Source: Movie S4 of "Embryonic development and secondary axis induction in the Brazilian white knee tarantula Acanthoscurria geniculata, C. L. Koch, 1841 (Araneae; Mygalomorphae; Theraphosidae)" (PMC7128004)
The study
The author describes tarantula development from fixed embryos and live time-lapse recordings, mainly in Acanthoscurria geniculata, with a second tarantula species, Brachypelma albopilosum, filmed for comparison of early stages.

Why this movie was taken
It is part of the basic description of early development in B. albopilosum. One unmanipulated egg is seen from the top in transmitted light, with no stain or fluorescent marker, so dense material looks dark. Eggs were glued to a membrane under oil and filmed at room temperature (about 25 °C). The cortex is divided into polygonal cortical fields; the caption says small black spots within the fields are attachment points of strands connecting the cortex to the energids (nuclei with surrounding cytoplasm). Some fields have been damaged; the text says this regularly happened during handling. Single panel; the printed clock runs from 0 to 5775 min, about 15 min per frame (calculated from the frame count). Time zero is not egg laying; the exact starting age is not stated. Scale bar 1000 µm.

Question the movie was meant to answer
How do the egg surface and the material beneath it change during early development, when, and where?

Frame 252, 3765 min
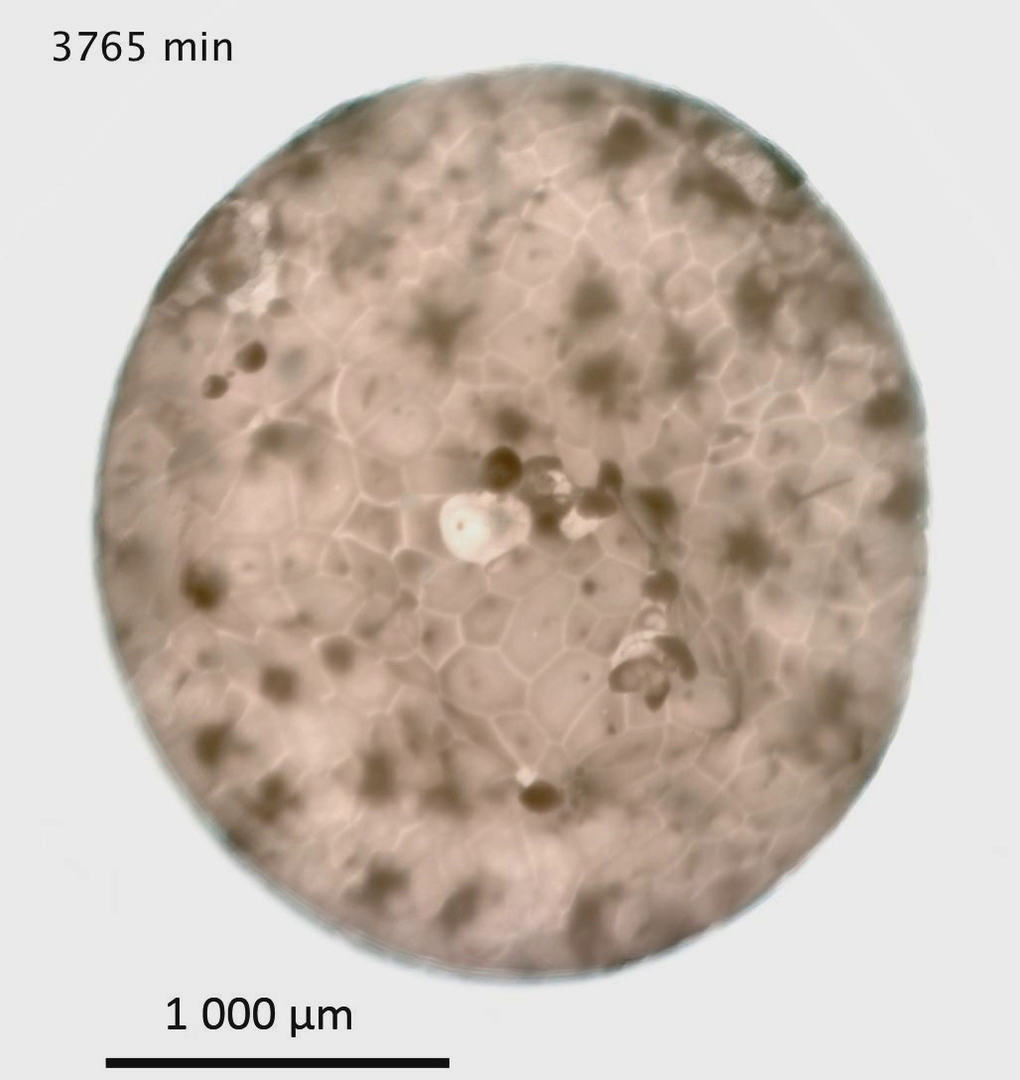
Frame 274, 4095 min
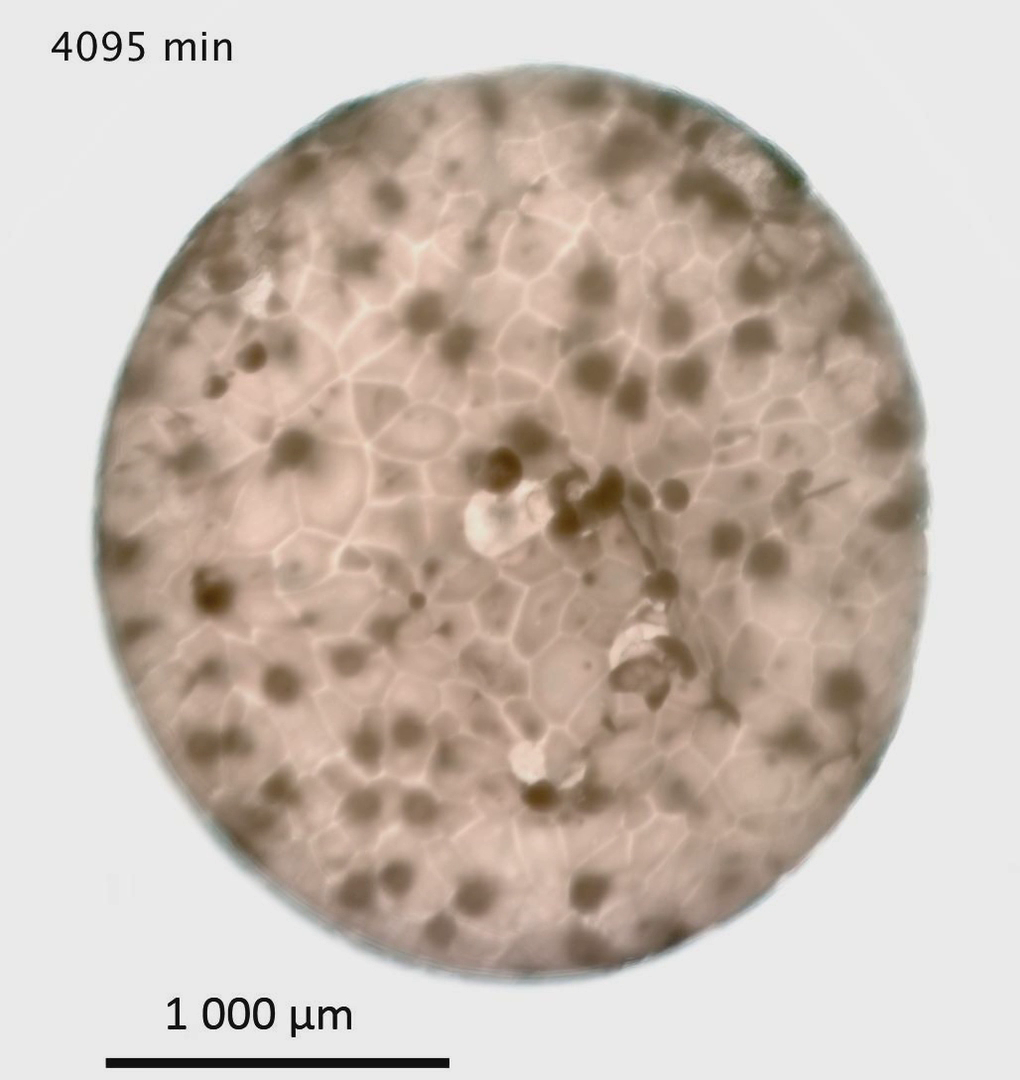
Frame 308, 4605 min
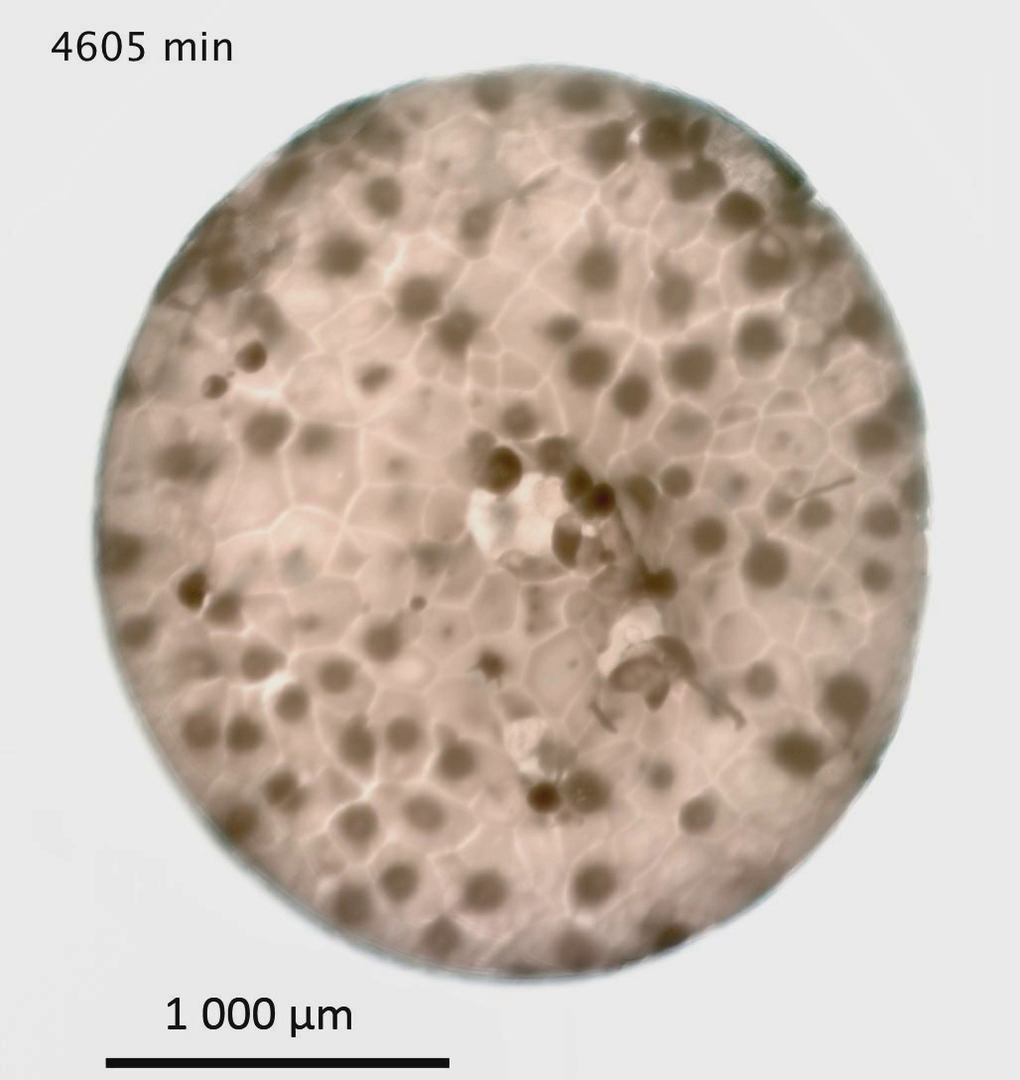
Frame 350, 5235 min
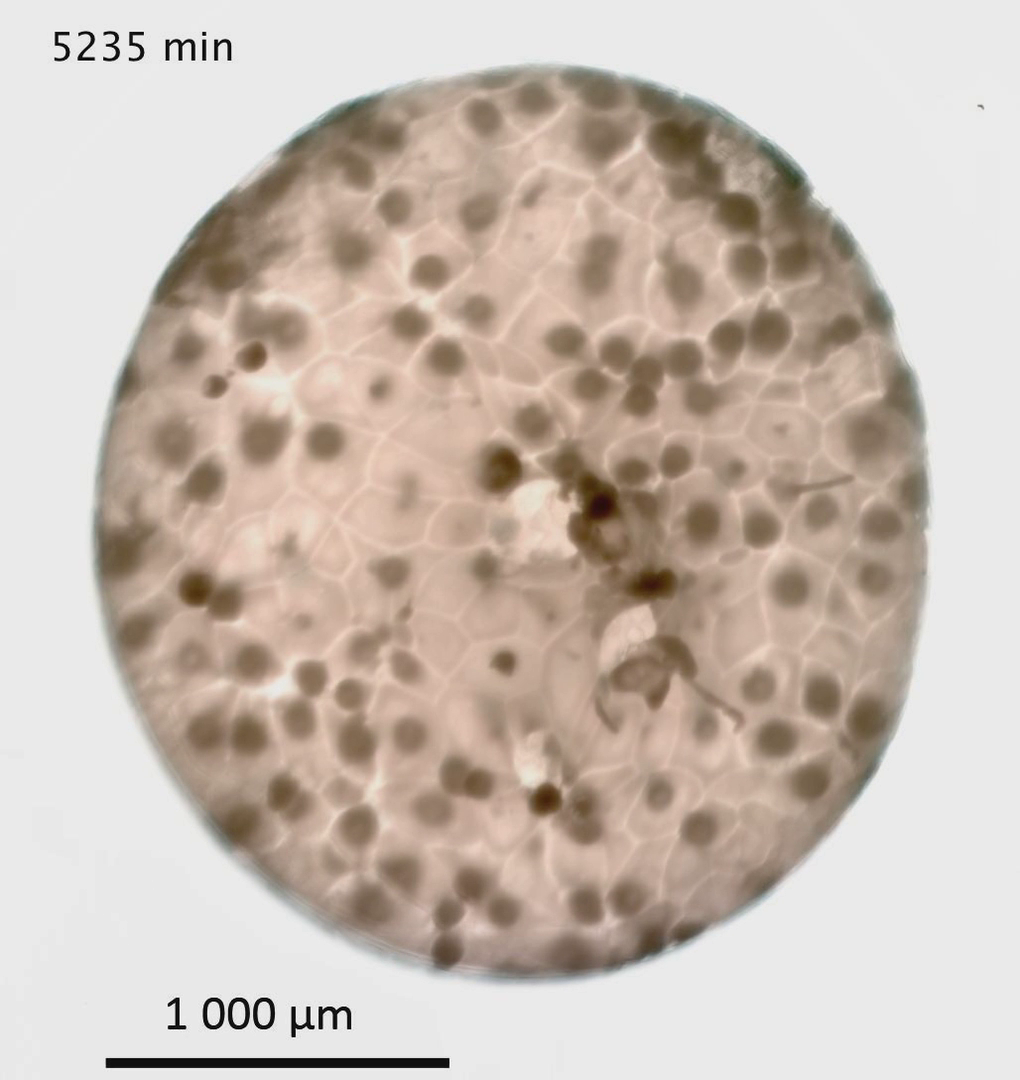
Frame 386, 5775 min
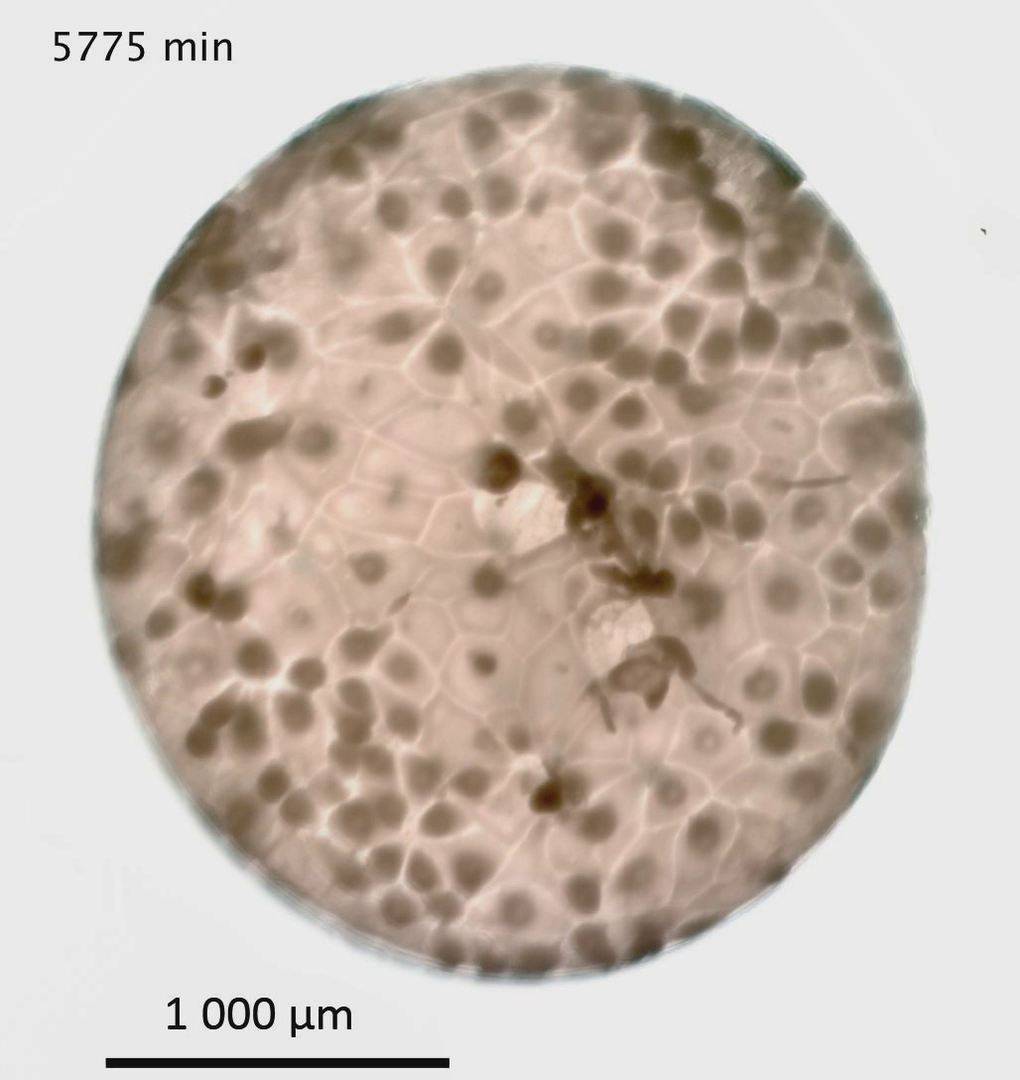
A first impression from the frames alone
Small fields without visible bodies disappear as nearby bodies divide. A group of small pale-bordered polygons with no dense body is visible above the central wound from about 4455 to 4950 min. It is no longer recognizable by about 5115 min, when neighbouring bodies have doubled. Later outlines there are larger, straighter and pointed toward the bodies. The surface network may therefore be rebuilt, with empty fields fusing into the territories of energids rather than each field becoming one cell. Loss of focus could hide borders.

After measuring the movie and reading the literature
Empty surface fields mostly stretch, not vanish
In one tarantula egg, the two clearest nucleus-free surface patches that seemed to vanish as neighbouring cells divided were still there, pulled into long thin shapes, and only one small patch beside the dividing cell clearly lost its outline.

As energids (nuclei with surrounding cytoplasm) settle into the tarantula egg cortex, some polygonal fields hold no dense body. The first reader saw a small group above the wound become unrecognizable between 4950 and 5115 min and suggested that empty fields fuse into energid territories. Two limits come first: there is no membrane label, so fusion cannot be told from covering, and the loss could not be tested in another egg.

The group exists, with about five fields. Two of five, A and B, do not disappear. Their shared border stands above the highest null value in 29 of 29 frames of the supposed disappearance (332-360) and in 86 of 89 frames overall; erasing it in the pixels drops the measure to at most 1.2 grey levels, so the test can detect loss. An earlier watershed argument failed that erasure test and is withdrawn. The border fades, from 10.6 to 3.9 grey levels by frames 361-380, and fails in three late frames, which explains why small stills miss it.

Over 12 segmentation settings aspect ratio rises from about 1.2 to 2.05-2.25 (A) and from 1.3 to 1.85-1.95 (B), while median areas change by only a few per cent. Single-frame areas scatter much more (A 749-1360 px2), so constancy holds for medians only. The stretch starts at frames 331-333, as the neighbouring body cleaves. The 'straighter, pointed' outlines are thus largely the same fields deformed. What pulls them is untested.

One of five, C, loses its outline in frames 332-336, as a daughter moves over its place. C had abutted that body since about frames 258-266. I infer that it was taken up by the energid; covering or contraction remains possible. D and E are uncertain. Of seven other dividing bodies inspected by eye, three had a lobe and a daughter took its place in all three; four had no clear lobe.

In S1, another species, two energid-free fields persist and bend, by eye. The other four movies opened start too late, end too early or are too coarse.

The source paper already says that each energid fuses with several fields, that some fields stay unoccupied and that energid-free fields later contract (Fig. 2). Its Fig. S3, from this movie, was not available. In Cupiennius, lobate energid cytoplasm becomes rounded after a few divisions. The general idea is therefore in print; the claim that this group vanishes is wrong for its two clearest members. What is left is small: two empty fields in one wounded egg, tracked through a neighbour's division.

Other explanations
Empty fields fuse wholesale into energid territories (first reader): against, A and B keep their shared border (29/29 frames); remains possible for C, D and E. About 0.05 for the whole group.
C is only covered by the dense daughter: cannot be excluded, no membrane label; against, no C outline reappears in 336-386. About 0.3 for C.
C shrinks by contraction, as the paper describes for other fields: no gradual shrinkage seen before the daughter arrives, but not measured because segmentation of C failed. About 0.15 for C.
Loss of focus: the sharpness dip precedes the event and recovers; rejected as the cause, although fading contrast (10.6 to 3.9) explains why small stills lose A and B.
Wound closure or the second division, rather than the first, stretches A and B: untested; either may contribute.

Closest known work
PMC7128004 (source, opened): nearest. Same: several fields per energid, unoccupied fields, later contraction. Left as new: tracking of 2 empty fields in 1 egg through a neighbour's division.
PMC3141654 (Cupiennius salei, passages opened): energids reach the surface with finger-like, lobate periplasm that becomes rounded after a few division cycles; resembles C. Differs: no empty fields followed.
PMC4982120 (P. tepidariorum germ disc, passages opened): cellularization at about 16 nuclei; different mechanism.
PMC7082966 (P. tepidariorum review, opened): nothing matching in the passages.

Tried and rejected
Watershed separation of A and B as proof of persistence: failed its erasure control (still 'distinct' in 45/45 frames); replaced by the ridge test with null and erased controls. First ridge null (0.0 inside B) was trivial. Watershed of C leaked into the dark body (about 7,000-8,900 px2), so C rests on frames, kymographs and ridge positions. Forced-seed tracker and its ring-field control gave unusable areas. No remote undisturbed field was measured successfully as a shape control. Of 5 literature searches, none returned a title or opening about tracking empty fields; only open papers were searched, and older work (Holm, Yoshikura) was not read.

